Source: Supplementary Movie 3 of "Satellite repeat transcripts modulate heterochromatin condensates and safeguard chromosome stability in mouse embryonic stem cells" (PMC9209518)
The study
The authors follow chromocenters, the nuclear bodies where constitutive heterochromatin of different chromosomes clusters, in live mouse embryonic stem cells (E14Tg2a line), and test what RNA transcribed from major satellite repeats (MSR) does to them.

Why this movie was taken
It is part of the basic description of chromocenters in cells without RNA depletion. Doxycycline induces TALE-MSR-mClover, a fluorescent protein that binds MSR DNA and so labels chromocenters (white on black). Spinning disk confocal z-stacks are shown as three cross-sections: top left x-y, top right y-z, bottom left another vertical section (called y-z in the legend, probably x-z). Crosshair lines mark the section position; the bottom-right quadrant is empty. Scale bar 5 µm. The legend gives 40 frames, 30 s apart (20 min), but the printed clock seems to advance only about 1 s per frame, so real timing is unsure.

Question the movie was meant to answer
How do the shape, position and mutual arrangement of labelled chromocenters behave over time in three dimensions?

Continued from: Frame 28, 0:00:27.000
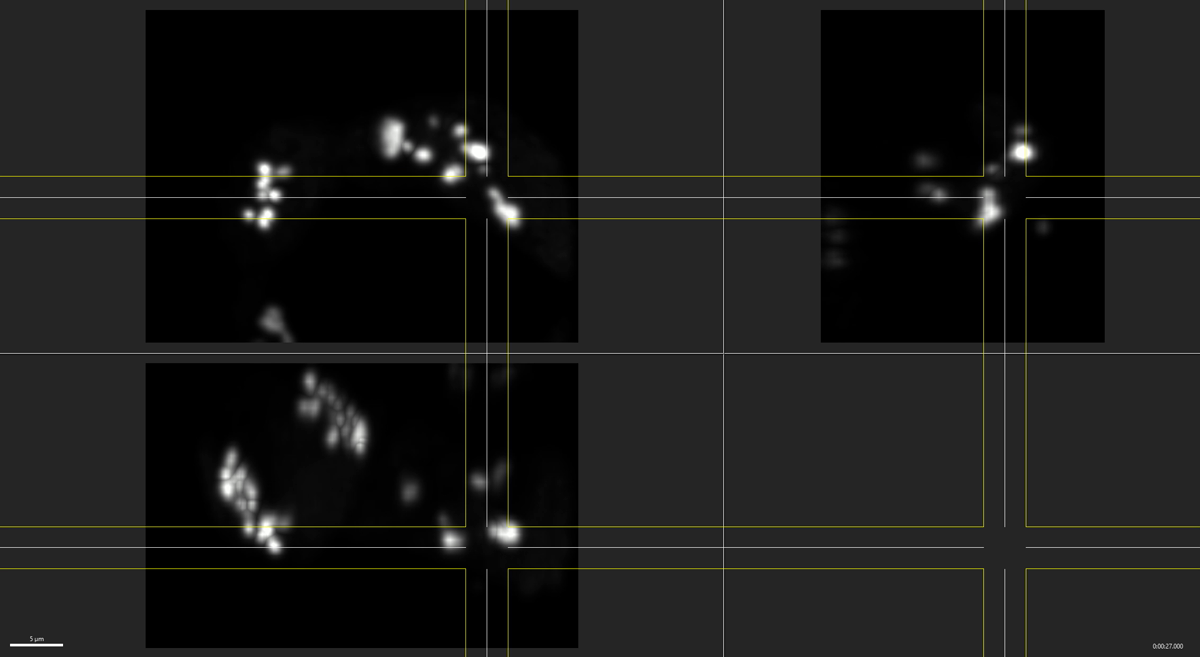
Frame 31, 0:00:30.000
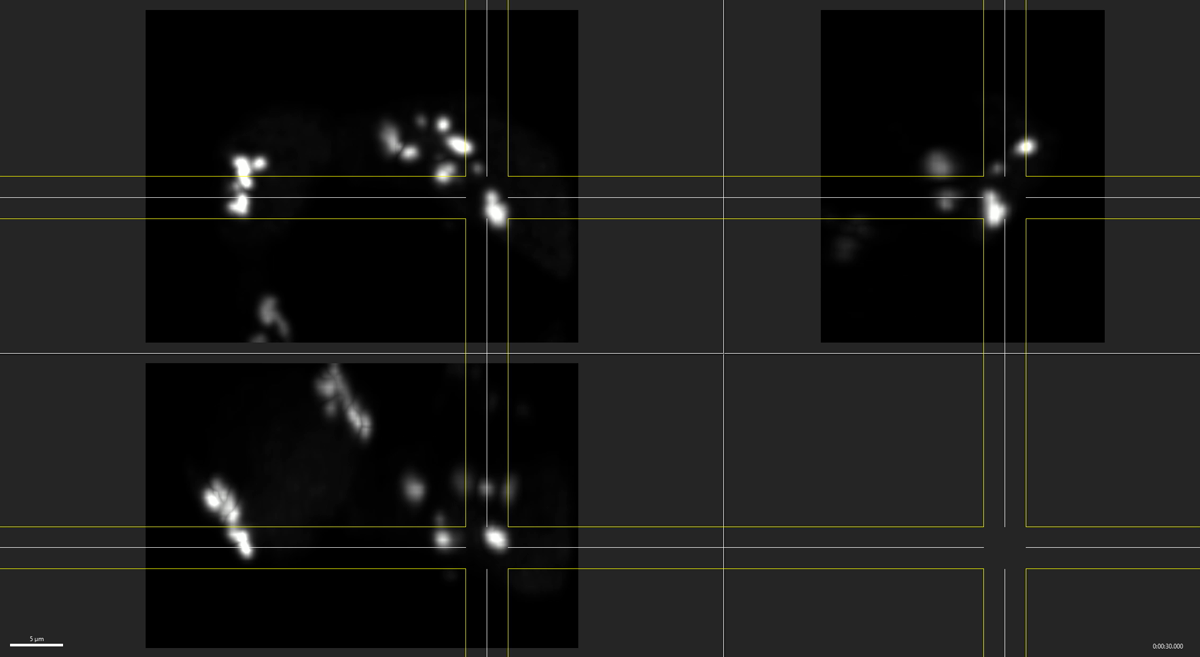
The dividing cell is moving into late anaphase. Its two centromere sets part from about 11 to 15 µm, by roughly 1.5 µm per frame. That is a little slower than before, and it now exceeds a typical metaphase spindle length, so spindle elongation (anaphase B) is probably doing most of the work. Each sheet also contracts: the lower one shortens from about 11 to under 9 µm, thins, and its beads merge, as expected when kinetochore fibres converge on a pole and crowd satellite arrays together. The upper sheet now reaches the edge of the stack, so some of its narrowing may be lost signal. Crowding sister centromeres could favour later chromocenter clustering, but I see no fusion among them here. The lower set crosses x-y as a compact bar, not yet the opening rosette.

In the interphase nucleus, the bridged small and larger chromocenters draw together: their combined body shortens from about 4 to 3.3 µm and the dip between them nearly disappears, leaving a shoulder. This looks like coalescence in progress, as liquid-like or sticky heterochromatin could do, although tilting of the pair could shorten it too. Chromocenters near the crosshair shift about 1–1.5 µm toward the dividing cell, while the large lobed body moves little and dims late. One vertical-section focus fades and returns, fitting passage through the section rather than dissolution. The lobes with an extension at the field edge stay joined.

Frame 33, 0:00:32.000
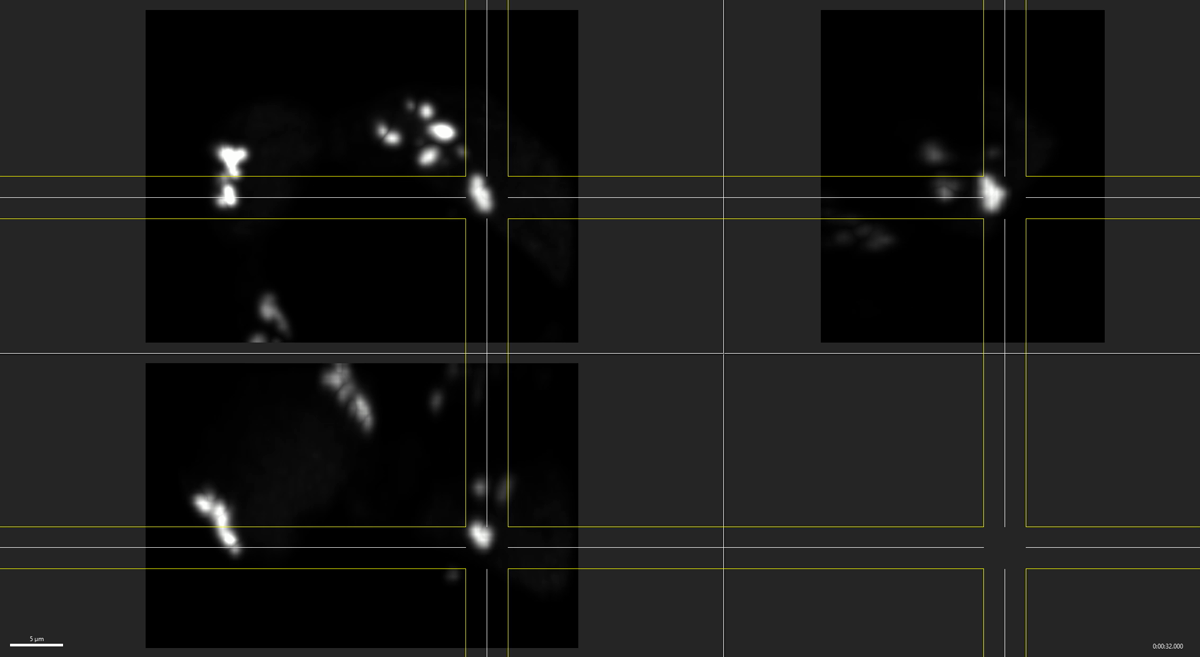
The dividing cell is probably nearing the end of spindle elongation. Its centromere sets still part, from about 15 to just over 17 µm, but at only about 1 µm per frame, half the early anaphase rate. Most of the visible movement is in the lower set; the upper one, clipped by the stack edge, shifts less. Slowing is expected as midzone sliding winds down and the cell cortex limits further travel. The lower satellite arrays settle into a thinner row of partly merged beads, continuing the crowding near the pole. In x-y they briefly show a second column of beads, then a compact bar, still not the opening rosette. The haze of unbound TALE stays broad between the sets, about 10 µm across, so the cell body has not yet narrowed there.

The interphase chromocenters now travel about 2 µm as a set toward the dividing cell, spacing largely kept. The field-edge lobes stay put, so uniform drift is unlikely; the nucleus or cell itself is moving. This displacement explains the bright body lost from y-z and foci lost from the vertical section. The former small and larger chromocenters move together as one two-lobed body at the crosshair, through all this travel, so their joining is more than a passing overlap. Nothing dissolves.

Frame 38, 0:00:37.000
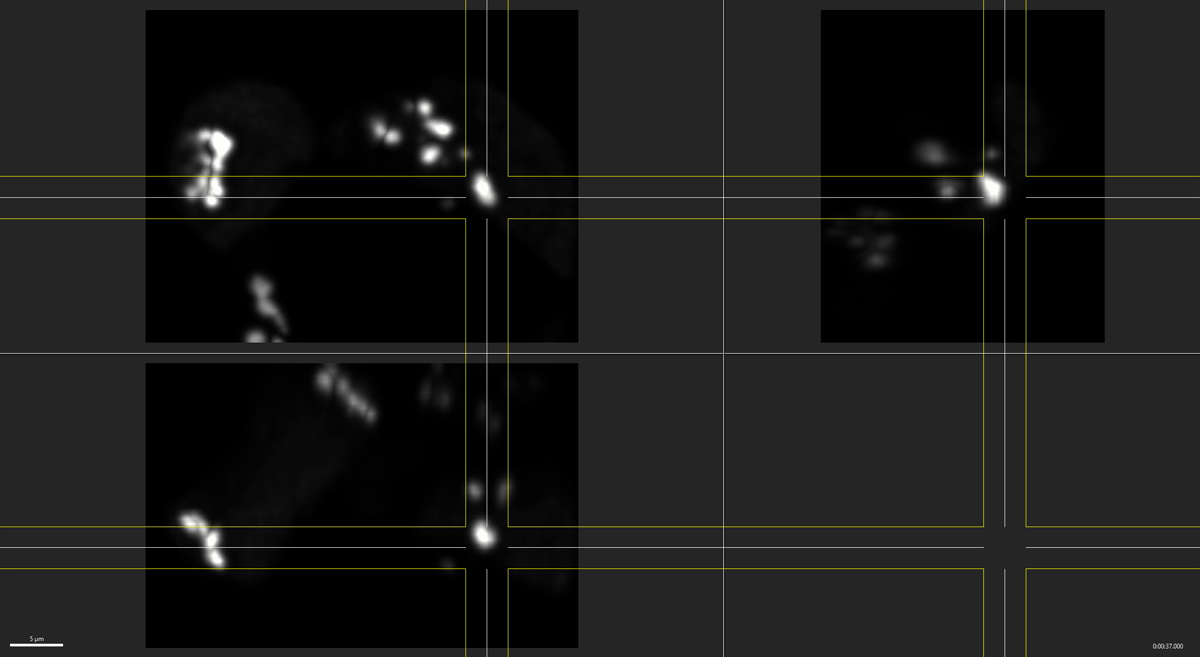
The dividing cell is finishing spindle elongation and reshaping its two centromere sets. The sets part only from about 17 to 19 µm, near 0.4 µm per frame, continuing the slowdown, and the lower set still makes most of the visible movement. That set now bends, its edges nearer the pole than its middle, as expected when kinetochore fibres draw centromeres around a pole. The upper sheet tilts at least 10° shallower, so the sheets are no longer quite parallel.

The cell body is narrowing between the sets. The haze of unbound TALE, which fills the cytoplasm, shrinks midway from roughly 10 to 8 µm across, turning a barrel into a straighter column. This fits cell elongation and the start of furrow ingression, though a waist is not yet distinct. In x-y, the lower satellite arrays go from a bar to two beaded columns around a dimmer gap, lying to one side of the rounded cytoplasm. This begins to resemble the opening rosette, strengthening the case that the opening frame came later.

The interphase chromocenters have nearly stopped travelling, most shifting under 0.5 µm with their spacing kept, so the nucleus moves in bouts. At the crosshair, the joined pair loses its two-lobed profile and becomes one elongated body about 3 µm long in all the sections that cut it lengthwise, so the two chromocenters have probably coalesced. The field-edge lobes shift by nearly 2 µm and lengthen in section, but stay joined.

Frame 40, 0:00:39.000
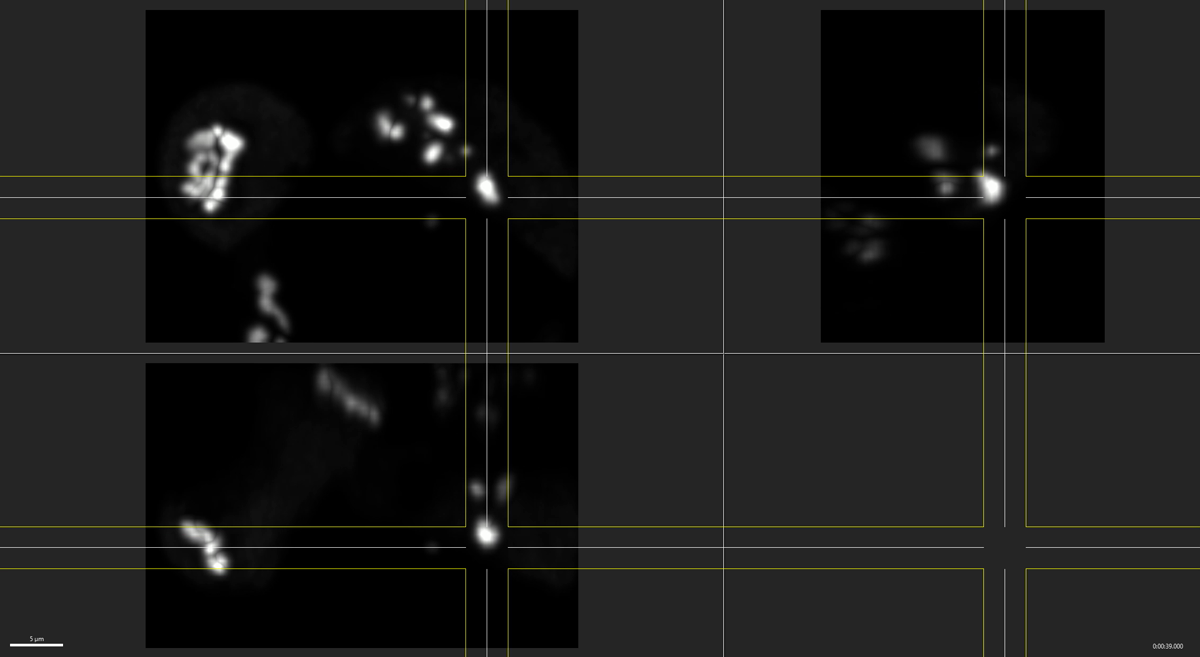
The dividing cell has nearly completed chromosome segregation and is now in cytokinesis. Its centromere sets hold at about 19–20 µm apart as spindle elongation ends. The cytoplasm between them, outlined by unbound TALE, pinches from about 8 to 5 µm while staying nearly 10 µm wide near the upper set. This waist midway between the sets is what a cleavage furrow produces, as an actomyosin ring probably contracts there; the reporter shows the cell's outline, not the ring. The part of the cell around the lower set also rounds up in x-y, and a dark gap opens between it and the neighbouring cell.

The lower set loses its bend and lies slightly flatter in the vertical section, so x-y now cuts more of it. Its satellite arrays appear abruptly in the last step as a beaded ring with a dim centre, probably centromeres arranged around the spindle axis. This is therefore a new view of the set, not new clustering. It matches the opening rosette and facing plates almost exactly, and the opening frame's waist is slightly narrower still, so that frame very probably belongs just after this one.

The interphase chromocenters shift by about half a micron and keep their arrangement. The coalesced body at the crosshair remains single and slightly shorter. The field-edge lobes remain joined.

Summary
Mouse major satellite DNA lies beside nearly every centromere. In interphase it clusters into chromocenters; in mitosis it travels with the centromeres. TALE-MSR-mClover shows both states here. The opening frame nearly matches clock 39 s, with a slightly narrower cell waist, so it is very probably a later time point shown first.

From about 1 to 22 s, the dividing cell holds one metaphase plate that rocks back and forth. At 23 s the plate broadens abruptly, and by 25 s it has become two parallel sheets, as expected after centromeric cohesin is cut. The sheets part to about 11 µm by 27 s, 15 µm by 30 s and 19–20 µm by 39 s, slowing throughout. Spindle elongation probably does much of this. Unbound TALE outlines the cell body, which narrows midway from about 10 µm at 32 s to 5 µm at 39 s: a cleavage furrow. The lower set crowds together and appears in x-y as a beaded ring. These speeds fit 30 s per frame, not 1 s.

The neighbouring interphase nucleus keeps mostly separate chromocenters, which turn and travel in bouts, largely as a set. One small chromocenter joins a larger one.

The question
Partly answered. In the interphase nucleus, chromocenters stay compact and differ in size. Much of their displacement is shared (7, 12–18, 30–32 s), then nearly stops (37–39 s), so it belongs to the nucleus or cell. Field-edge lobes also travel about 5 µm the same way over the movie, so drift or colony movement adds to it. The set is not rigid: two bodies flanking the crosshair go from about 4 to 7 µm apart in x-y between 1 and 27 s. A small and a larger chromocenter approach from 3.5 to about 2 µm by 18 s, are bridged by 23–27 s, and form one body by about 34 s. This is probable coalescence, within the optical resolution. I saw no clear splitting; other brightening or loss mostly fits passage through fixed sections. In mitosis, satellite DNA is reorganized completely, from plate to paired sheets (23–27 s) to ring (39 s). Full-stack tracking corrected for nuclear motion is needed. One nucleus and one division make a small baseline, without an RNA-depleted comparison.

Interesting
First, two chromocenters appear to coalesce within minutes, if frames are 30 s apart. Confidence is moderate: the bridge fills while their spacing hardly changes, and the product then moves as one, but close docking would look similar. Marking the two with different labels, or bleaching one half, would show whether their chromatin or bound proteins mix; repeating this after satellite RNA depletion would test the RNA's role.

Second, the interphase chromocenters move about 2 µm toward the dividing cell during late anaphase (30–32 s), while lobes at the field edge stay put; a gap between the two cells opens by 38–39 s in x-y. The neighbour may be filling space as the dividing cell changes shape. Confidence is low, from one example. Membrane and nuclear-envelope markers, with many divisions and myosin inhibition, would test it.

Third, the segregated satellite arrays form a crowded ring. This packing could bias which centromeres share a chromocenter in the daughters. The ring is clear at 39 s, but its consequence is speculative because the movie ends before nuclei re-form. Tracking marked centromeres into G1, with and without satellite RNA, would test whether ring neighbours later cluster.

